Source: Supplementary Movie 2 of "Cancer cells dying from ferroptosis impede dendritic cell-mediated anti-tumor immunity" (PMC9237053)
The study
The authors build an inducible model of ferroptosis, an iron-dependent form of cell death with lipid peroxidation, in mouse MCA205 fibrosarcoma cells, and use it to test how dendritic cells and the immune system respond to dying cancer cells. In the iGPX4KD line, doxycycline switches on an shRNA against GPX4, an enzyme that limits lipid peroxidation.

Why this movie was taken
It is one of a pair describing the model. Cells were seeded with doxycycline (1 µg/ml), ferrostatin-1 (0.5 µM, an inhibitor of lipid peroxidation) and SytoxGreen (1 µM; green, marks cells whose plasma membrane has become permeable). After 48 h they were washed with fresh medium that again contained ferrostatin-1; in the companion movie it was left out. Single panel: a grey image of the cells with green overlaid. The printed clock runs from day 0, 0:00 to day 3, 5:09. Scale bar 300 µm; field 1.70 × 1.27 mm. A text label appears over the image late on. The frame interval is not stated.

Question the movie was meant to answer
What happens to the cells, and to their SytoxGreen signal, before and after the wash when ferrostatin-1 is put back?

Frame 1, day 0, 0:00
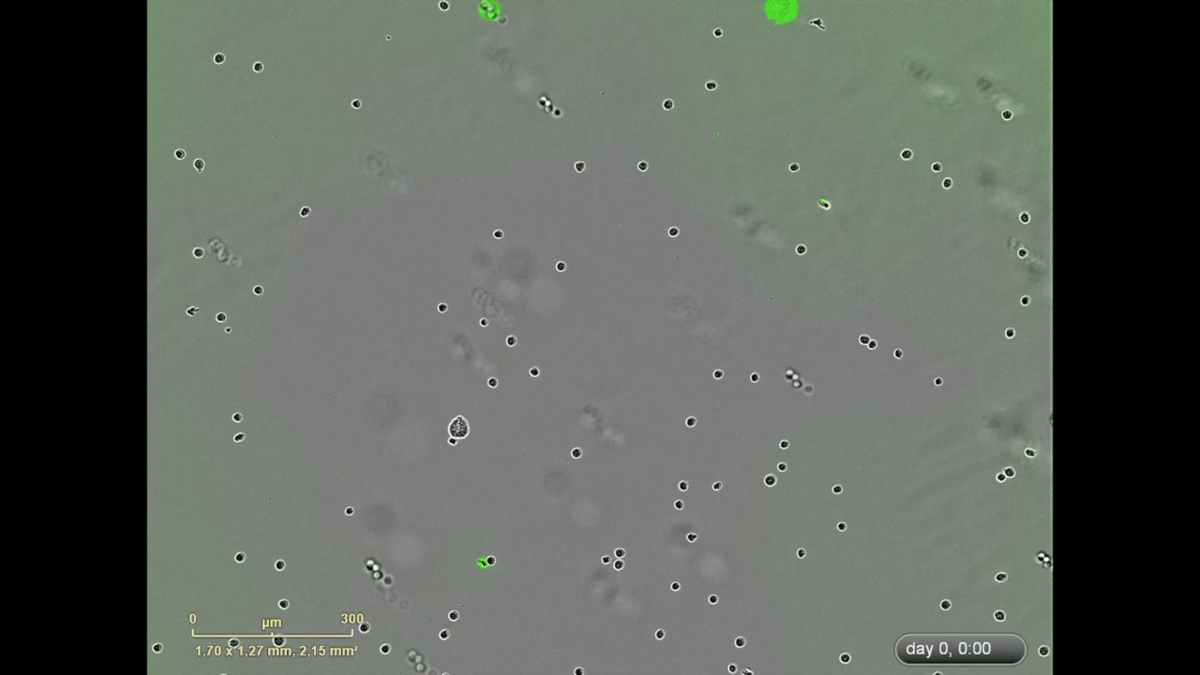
These MCA205 fibrosarcoma cells have only just been seeded, and most still have intact plasma membranes. Roughly 90–100 lie in focus, scattered and mostly single, nearly all compact spheres without protrusions, as expected of adherent cells that have been detached and have not yet spread. Almost all exclude SytoxGreen, which becomes bright on binding nucleic acids once the membrane is permeable. The few positive objects, including two large, blurred ones probably floating above the focal plane, are likely cells or debris damaged during handling, since doxycycline has had no time to act. One much larger granular body may be a giant cell or a clump.

Normally, GPX4 uses glutathione to reduce phospholipid hydroperoxides to harmless alcohols. Without it, iron-driven chain reactions can oxidise membrane lipids until the membrane fails, which is ferroptosis. Doxycycline should now be switching on the shRNA, but existing GPX4 mRNA and protein must decay first, so the cells are probably still GPX4-competent. Ferrostatin-1 traps lipid radicals (PMC11283900) and should stand in for the enzyme as it disappears. The experiment asks whether these cells can attach, divide and keep SytoxGreen out under that protection, and whether they continue to do so when the inhibitor is put back after the 48 h wash. Neither GPX4 nor lipid peroxidation is imaged directly.

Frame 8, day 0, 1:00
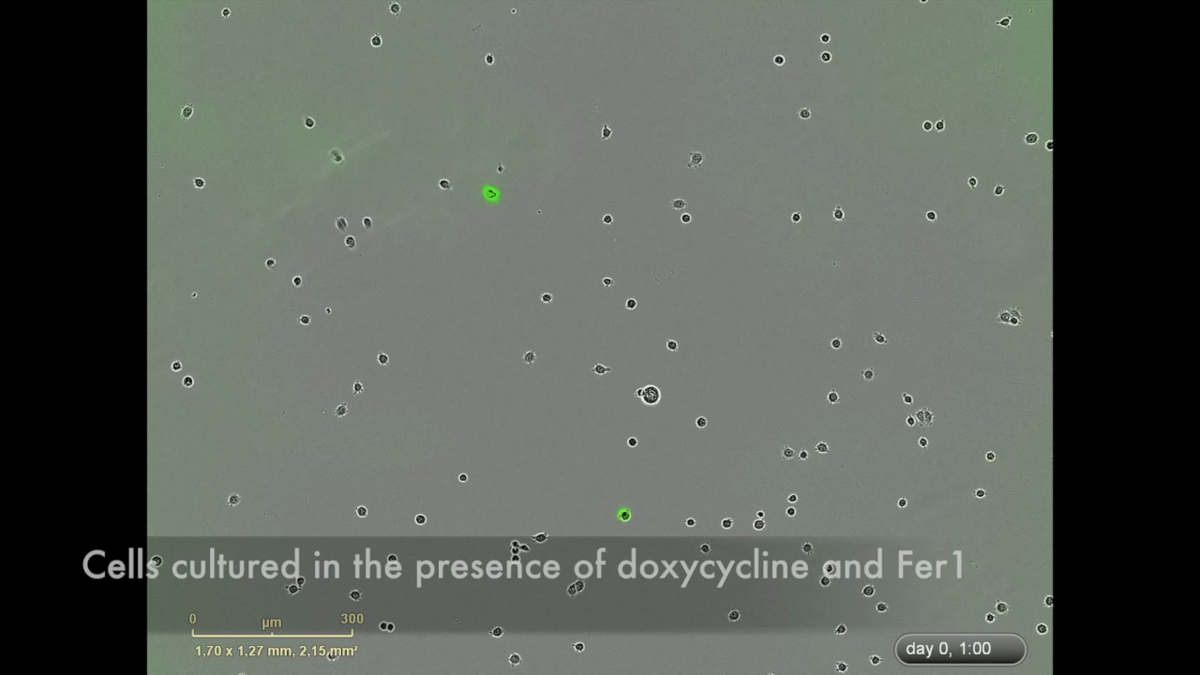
The fibrosarcoma cells have settled onto the dish and are starting to attach. The suspended, out-of-focus cells and clumps have largely gone. Many cells now have spiky or ruffled margins and some look flatter and paler, whereas an hour ago nearly all were smooth spheres. In other adherent cells, this stage reflects integrins gripping matrix proteins while actin pushes out filopodia and small lamellipodia, and that is probably happening here. Many cells are still round, so spreading is uneven and early.

Nearly every cell still excludes SytoxGreen; only two clearly positive bodies remain, and the two large blurred ones are no longer in view. The cells have shifted too much between the two time points to be matched individually, so these two cannot be called new deaths.

An hour is probably too short for the shRNA to deplete GPX4, so this intact state says little yet about ferrostatin-1 protection.

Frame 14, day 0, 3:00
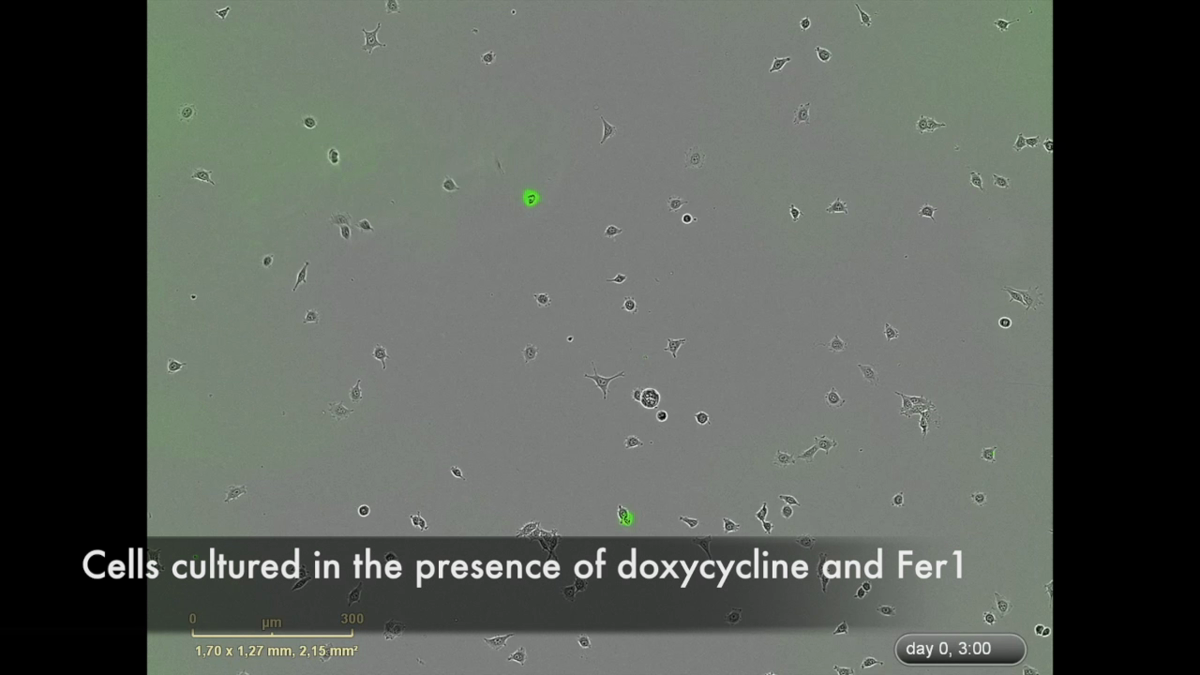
The fibrosarcoma cells are now converting initial contact into real adhesion. Many that were round or merely spiky at 1:00 have become flatter and drawn out into spindles, triangles or stars with long processes, and they look paler because thinner cells refract less light. Actin-driven protrusion, anchored through integrin adhesions and opposed by myosin contraction, probably produces these shapes. Spreading remains uneven, with some cells still spherical.

Some cells may already be cycling. In the lower left, one round cell was replaced by a touching pair within an hour, and both then put out protrusions, as daughters do after mitosis; a drifting neighbour could also explain this. Close by, a cell that had spread appears to have rounded up again while excluding SytoxGreen, possibly to divide.

The same two bright SytoxGreen-positive bodies persist. One has drifted about 75 µm without spreading, as loosely attached dead material would. One spreading cell near the right edge carries a tiny positive speck, which could be debris. No wave of permeabilisation has begun, but GPX4 is probably still present, so ferrostatin-1 remains largely untested.

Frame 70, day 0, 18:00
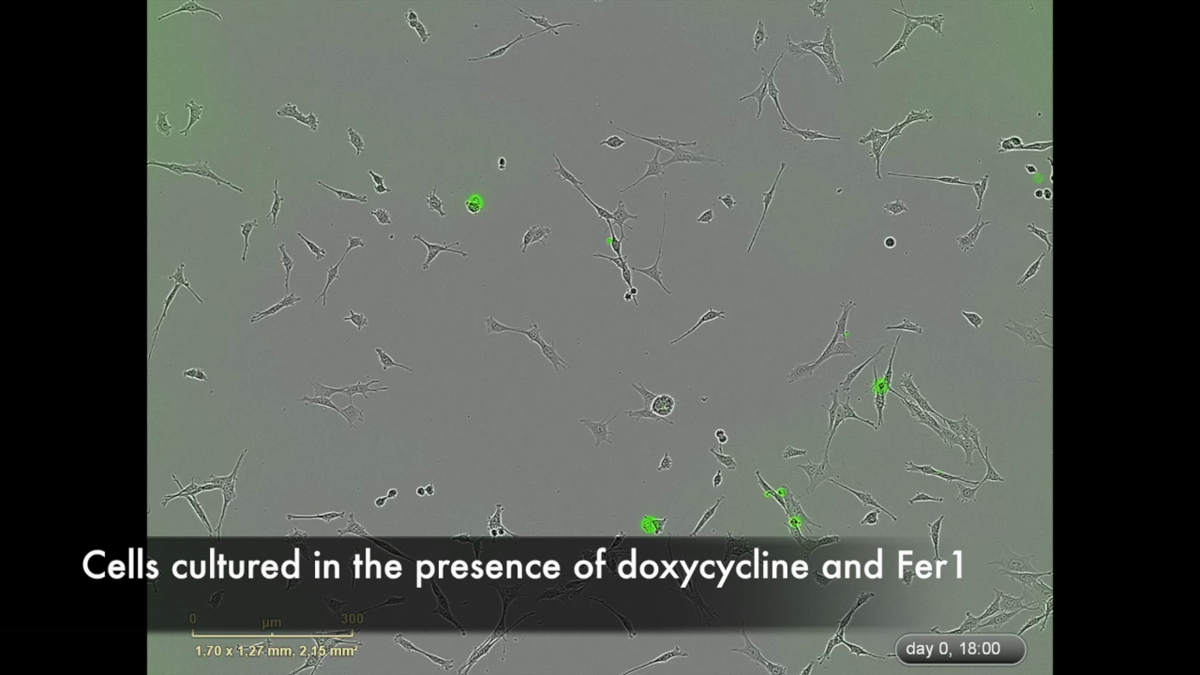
The fibrosarcoma cells have moved from adhesion into migration and proliferation. Most are now long spindles or branched stars, some with processes over 100 µm long, and they change shape and position from hour to hour, as expected of mesenchymal cells crawling by actin protrusion and rear contraction.

Division is now better supported. In the lower left, two neighbouring spread cells, still spread at 17:00, have been replaced within the hour by two tight pairs of round, SytoxGreen-negative cells, most simply mitotic daughters; similar pairs appear elsewhere.

A few more SytoxGreen-positive bodies have appeared, mainly on the right from about 8:00, but they remain isolated. Several sit against well-spread cells. The upper one, which drifted freely until 3:00, was reached by a spreading cell by about 8:00 and has stayed with a cell since. The lower one has been against a spread cell since about 3:00, and the two shift together. Surface-bound or engulfed debris is possible, as is sporadic death.

GPX4 is probably falling by now, so continued growth is compatible with ferrostatin-1 protection, but does not yet prove it.

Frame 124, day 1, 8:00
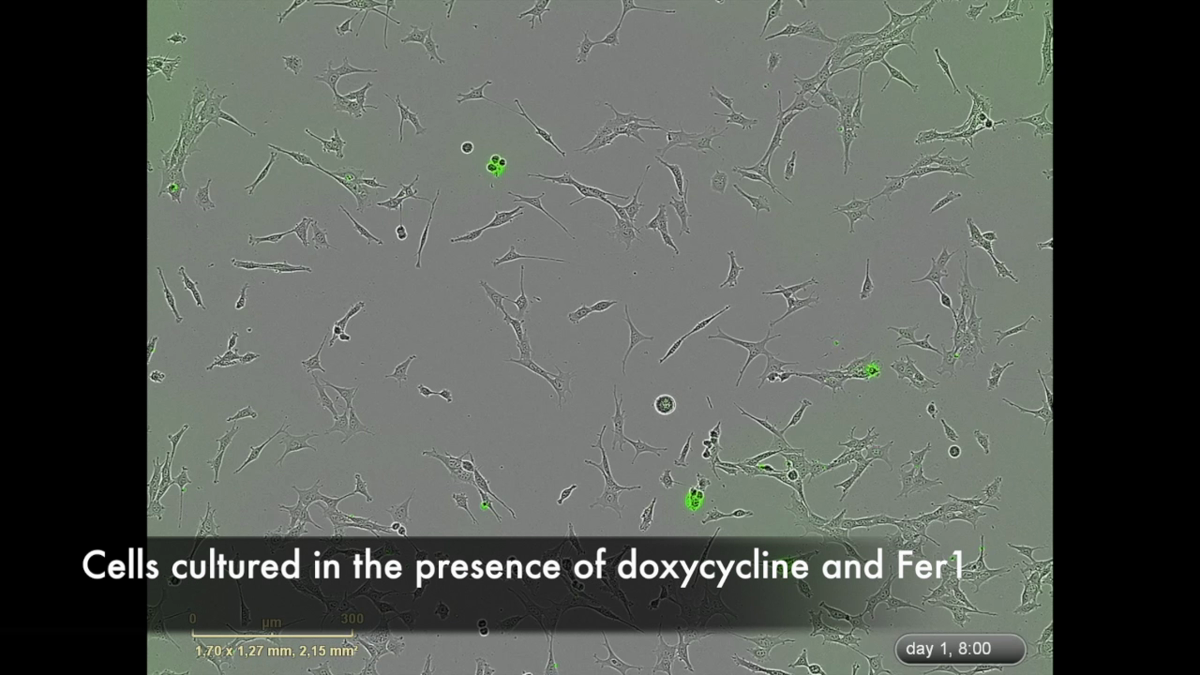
The fibrosarcoma population keeps dividing and crawling without a rise in overt membrane failure. Spread cells are clearly more numerous than at 18:00, and tight pairs of round, SytoxGreen-negative cells keep appearing, as expected of mitosis. Daughters and migrating neighbours now touch, forming loose strands and networks, especially at the lower right and upper right.

Bright SytoxGreen-positive bodies remain few, so their share of the population has fallen. The two largest shift position with spread cells, which strengthens the idea that living cells carry bound or engulfed dead material. By 8:00 each signal surrounds a cluster of rounded bodies; the carriers have probably rounded up to divide, though they could be dying, and re-spreading would decide it. The large granular sphere near the centre has stayed put and largely SytoxGreen-negative, without spreading, while its neighbour crawled off.

After 32 h of doxycycline, GPX4 is probably substantially reduced, so this growth fits ferrostatin-1 protection, but only inhibitor withdrawal can show the cells depend on it.

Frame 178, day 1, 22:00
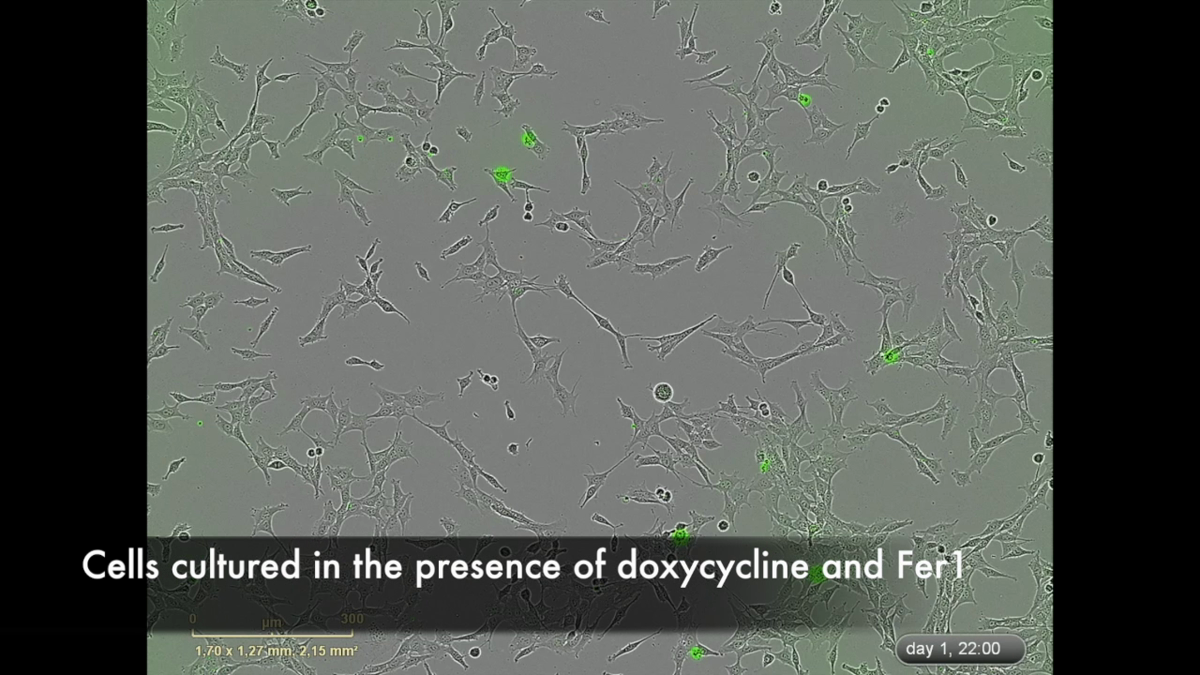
The fibrosarcoma cells are still proliferating under ferrostatin-1, and nearly all still exclude SytoxGreen. Spread cells are denser than at 8:00, especially toward the lower right, where small strands have merged into a continuous network, and tight pairs of round, negative cells remain common. Cells at the network's edge keep crawling and changing shape, so the culture is motile as well as intact.

The two largest SytoxGreen-positive masses bear on the open question about their carriers. The upper one changed from a cluster of rounded bodies to an irregular mass by 10:00. It stretched by 20:00 and now appears as two positive bodies, each with a spread cell. This favours re-spreading and sharing of bound or engulfed debris between cells, perhaps daughters, over death of the carrier; the lower mass is less clear. A few other positive bodies have appeared, but their neighbours remain negative, so no wave of permeabilisation is spreading.

After 46 h, GPX4 loss is probably well advanced, so ferrostatin-1 is plausibly compensating just before the wash.

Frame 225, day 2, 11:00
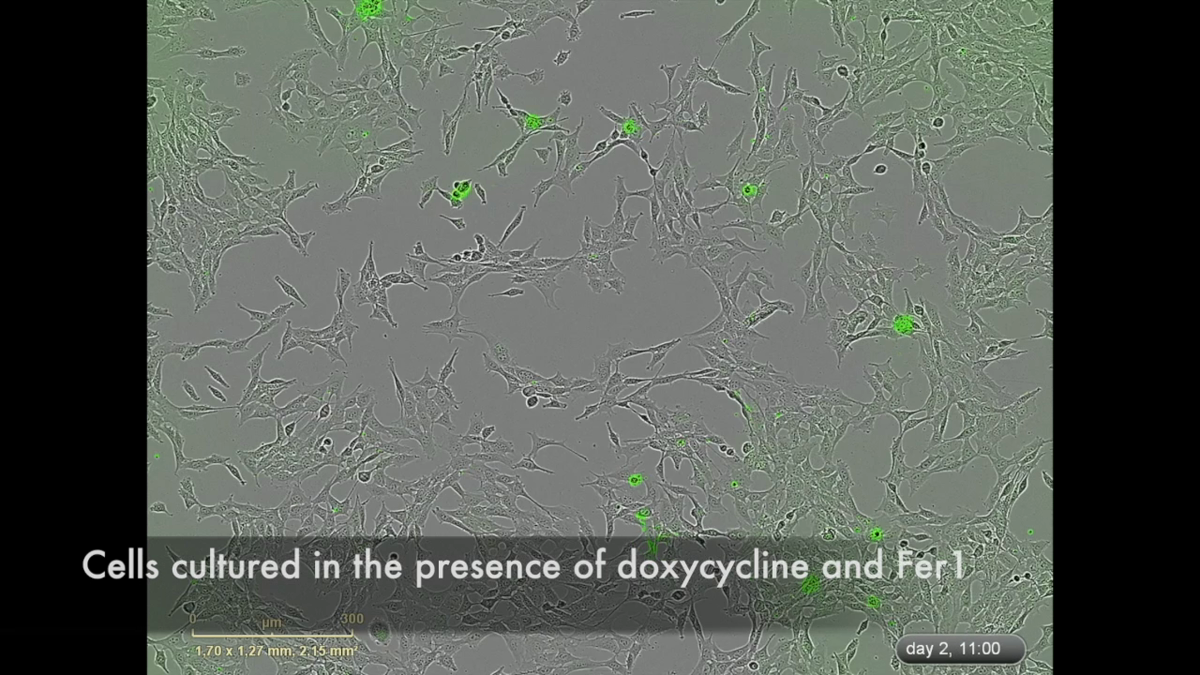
The fibrosarcoma cells keep proliferating, and their separate strands have merged into broad sheets, now on the left and along the bottom as well as at the lower right. Spread cells still exclude SytoxGreen almost everywhere, and round negative pairs continue to appear.

The conspicuous failure is that of the large granular sphere near the centre. It had held only faint SytoxGreen specks, and looks coarser and blebbed by 0:00. By 1:00 it is gone from its place and a swollen, strongly positive mass lies about 85 µm away, moving to about 130 µm by 3:00. It is probably the same body, its membrane opened within the hour and its attachment lost. The mass stays until 5:00; at 6:00 it is gone and a similar one lies about half a millimetre off at the right edge, itself gone by 11:00, as if drifting. Nearby cells stay intact, so this death did not spread; its cause is unclear.

The lower positive mass has drawn out and divided among spread cells, consistent with shared debris. A few new positive bodies appear, still isolated.

The nominal 48 h has passed, but nothing visible marks a wash, so the response to fresh ferrostatin-1 cannot yet be judged.

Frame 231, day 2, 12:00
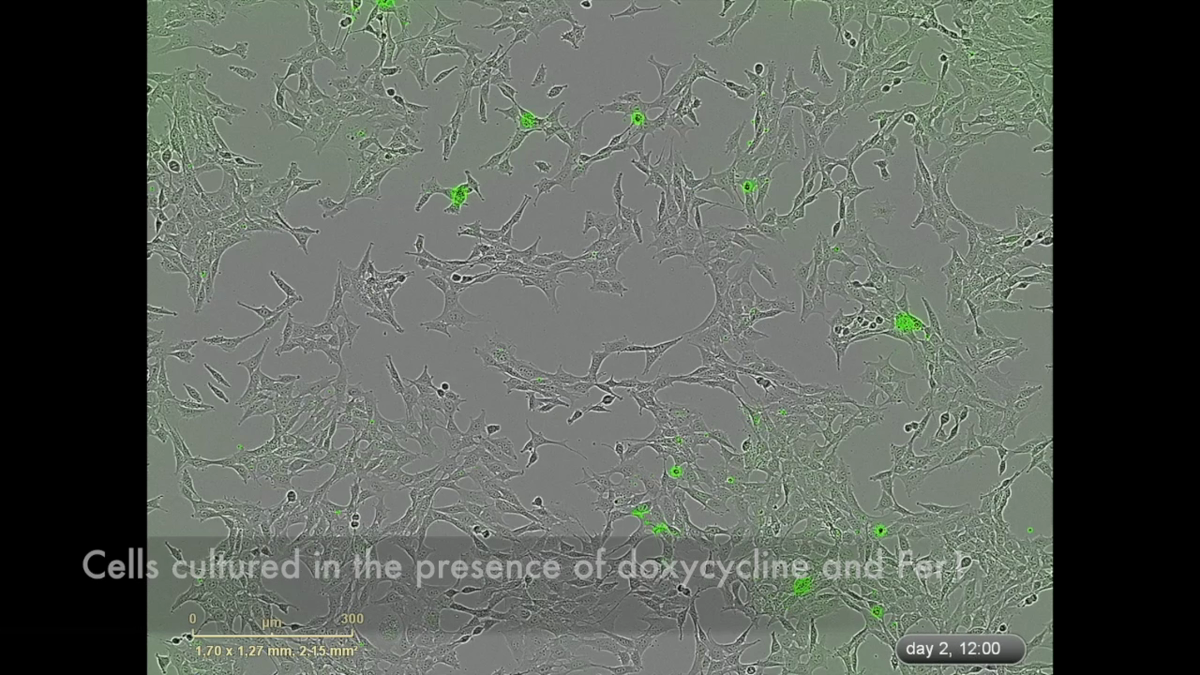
The fibrosarcoma cells continue to cycle and migrate, with no wave of membrane failure. In the lower-left sheet, the rounded cells and pairs of an hour ago are no longer round at those sites, while new round, SytoxGreen-negative cells and a tight pair have appeared nearby. This turnover fits mitotic rounding followed by daughter re-spreading, whereas dying cells would be expected to stay round or become positive.

The upper-left positive mass surrounded dark, rounded bodies at 11:00 and is now irregular, with processes extending around it. This again favours a living carrier that rounded up and re-spread, with the signal coming from bound or engulfed debris. One positive body at lower centre may have moved about 75 µm, so it could be loose or carried. Beside the right-hand mass, a cluster of round, negative bodies is new; division or early death could explain it.

The label names doxycycline and ferrostatin-1 but does not date the wash. The lack of spreading death still fits ferrostatin-1 protection.

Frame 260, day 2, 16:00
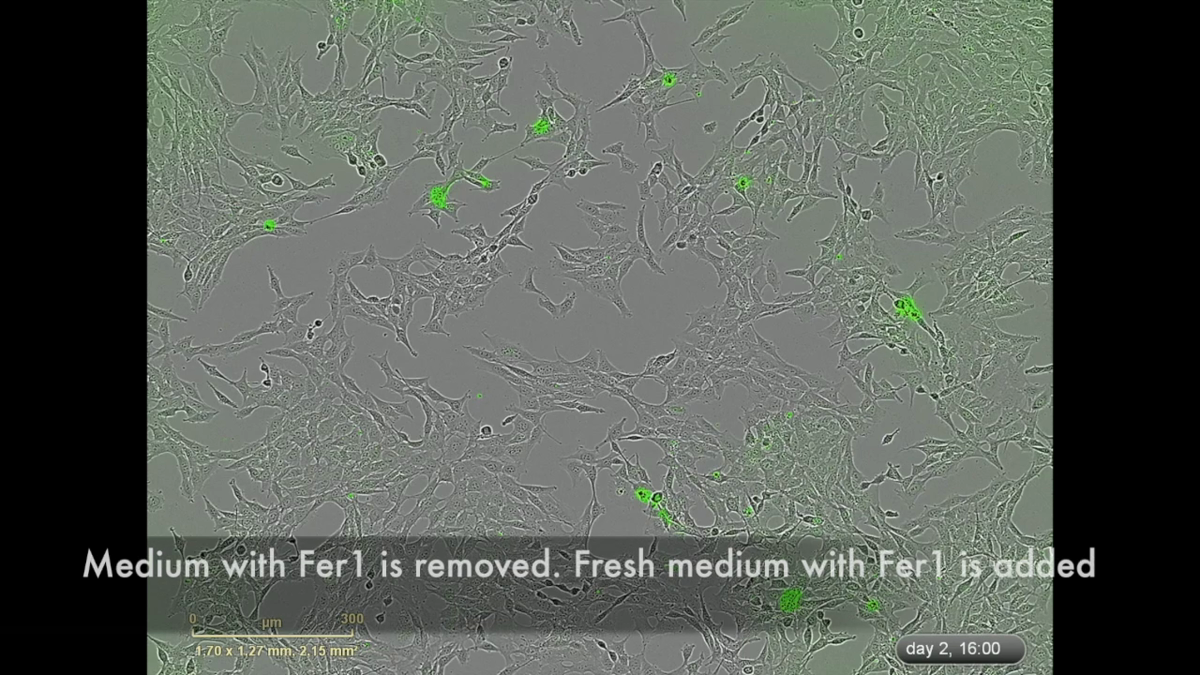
The fibrosarcoma cells remain attached, spread and almost entirely SytoxGreen-negative, and nothing in the culture itself marks a medium change. The label announcing fresh ferrostatin-1 fades in between 14:00 and 15:00, but the sheets keep their outlines, the established positive masses keep their neighbours and the field shifts by only about 15 µm, no more than in earlier hours. The label therefore does not date the wash, and this interval says nothing yet about renewed protection.

Cells also keep cycling: in the left-hand sheet, a tight negative pair seen at 15:00 is no longer evident by 16:00, while new round pairs appear nearby. The round cluster beside the right-hand mass has gone without a burst of positive bodies, favouring division and re-spreading, though detachment is possible.

A positive body at the lower right disappears between 14:00 and 15:00, and another near the right edge shifts about 150 µm, then vanishes, as loosely attached dead material can when it drifts. The upper-left mass extends along a neighbouring cell, and by 15:00 part of it sits on that cell, joined by a thin positive neck, as if bound or engulfed debris is being shared. A second new signal, at the free edge of the left sheet, could be a death or settled debris.

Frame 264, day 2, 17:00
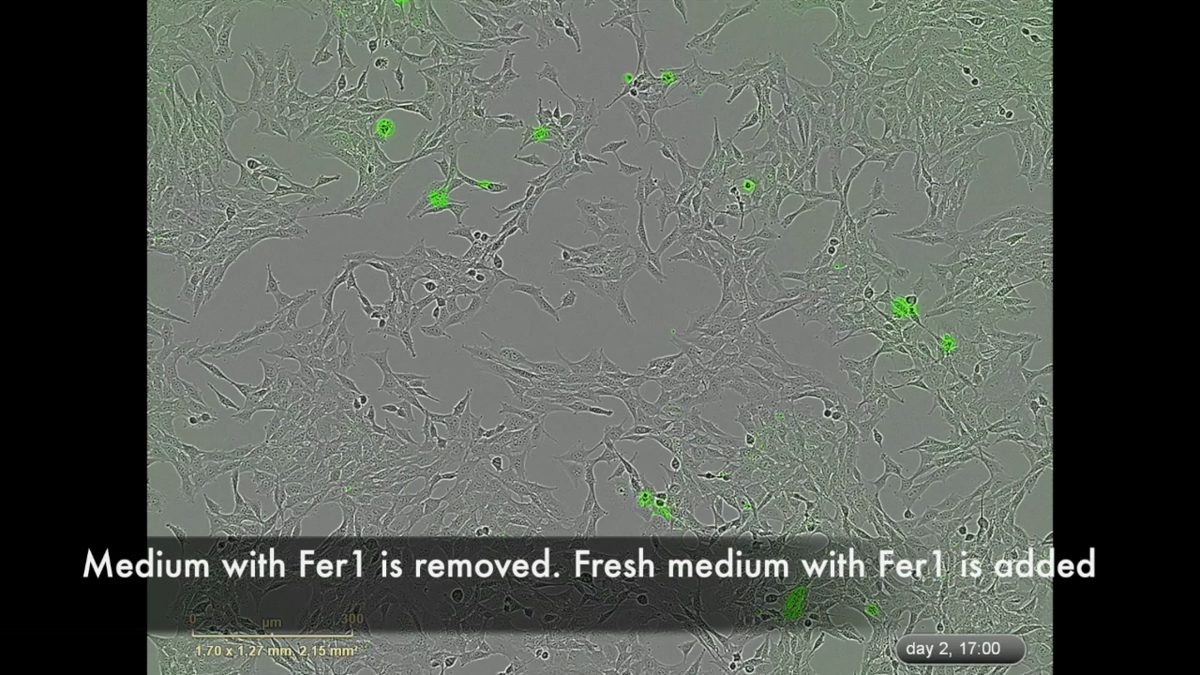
The fibrosarcoma cells keep dividing and crawling, and nearly all still exclude SytoxGreen. In the left-hand sheet, the round clusters and the rounded cell of an hour ago are no longer at their sites, while new tight, negative pairs have formed, which fits mitosis and daughter re-spreading.

A few positive bodies have appeared: a sizeable round one in the upper left, one beside the right-hand mass and a small one near the top. The upper-left body lies near a group of round, negative cells seen at 16:00 that is no longer there, so one of them may have died. It could also be the positive body lost from about 280 µm away, shed and resettled. The one beside the right-hand mass may be debris separated from it.

Neighbouring cells stay spread and negative, so no death wave is spreading. The label still announces the medium change, but the sheets look as they did an hour ago, so this remains evidence of growth under ferrostatin-1 rather than of a response to a fresh dose.

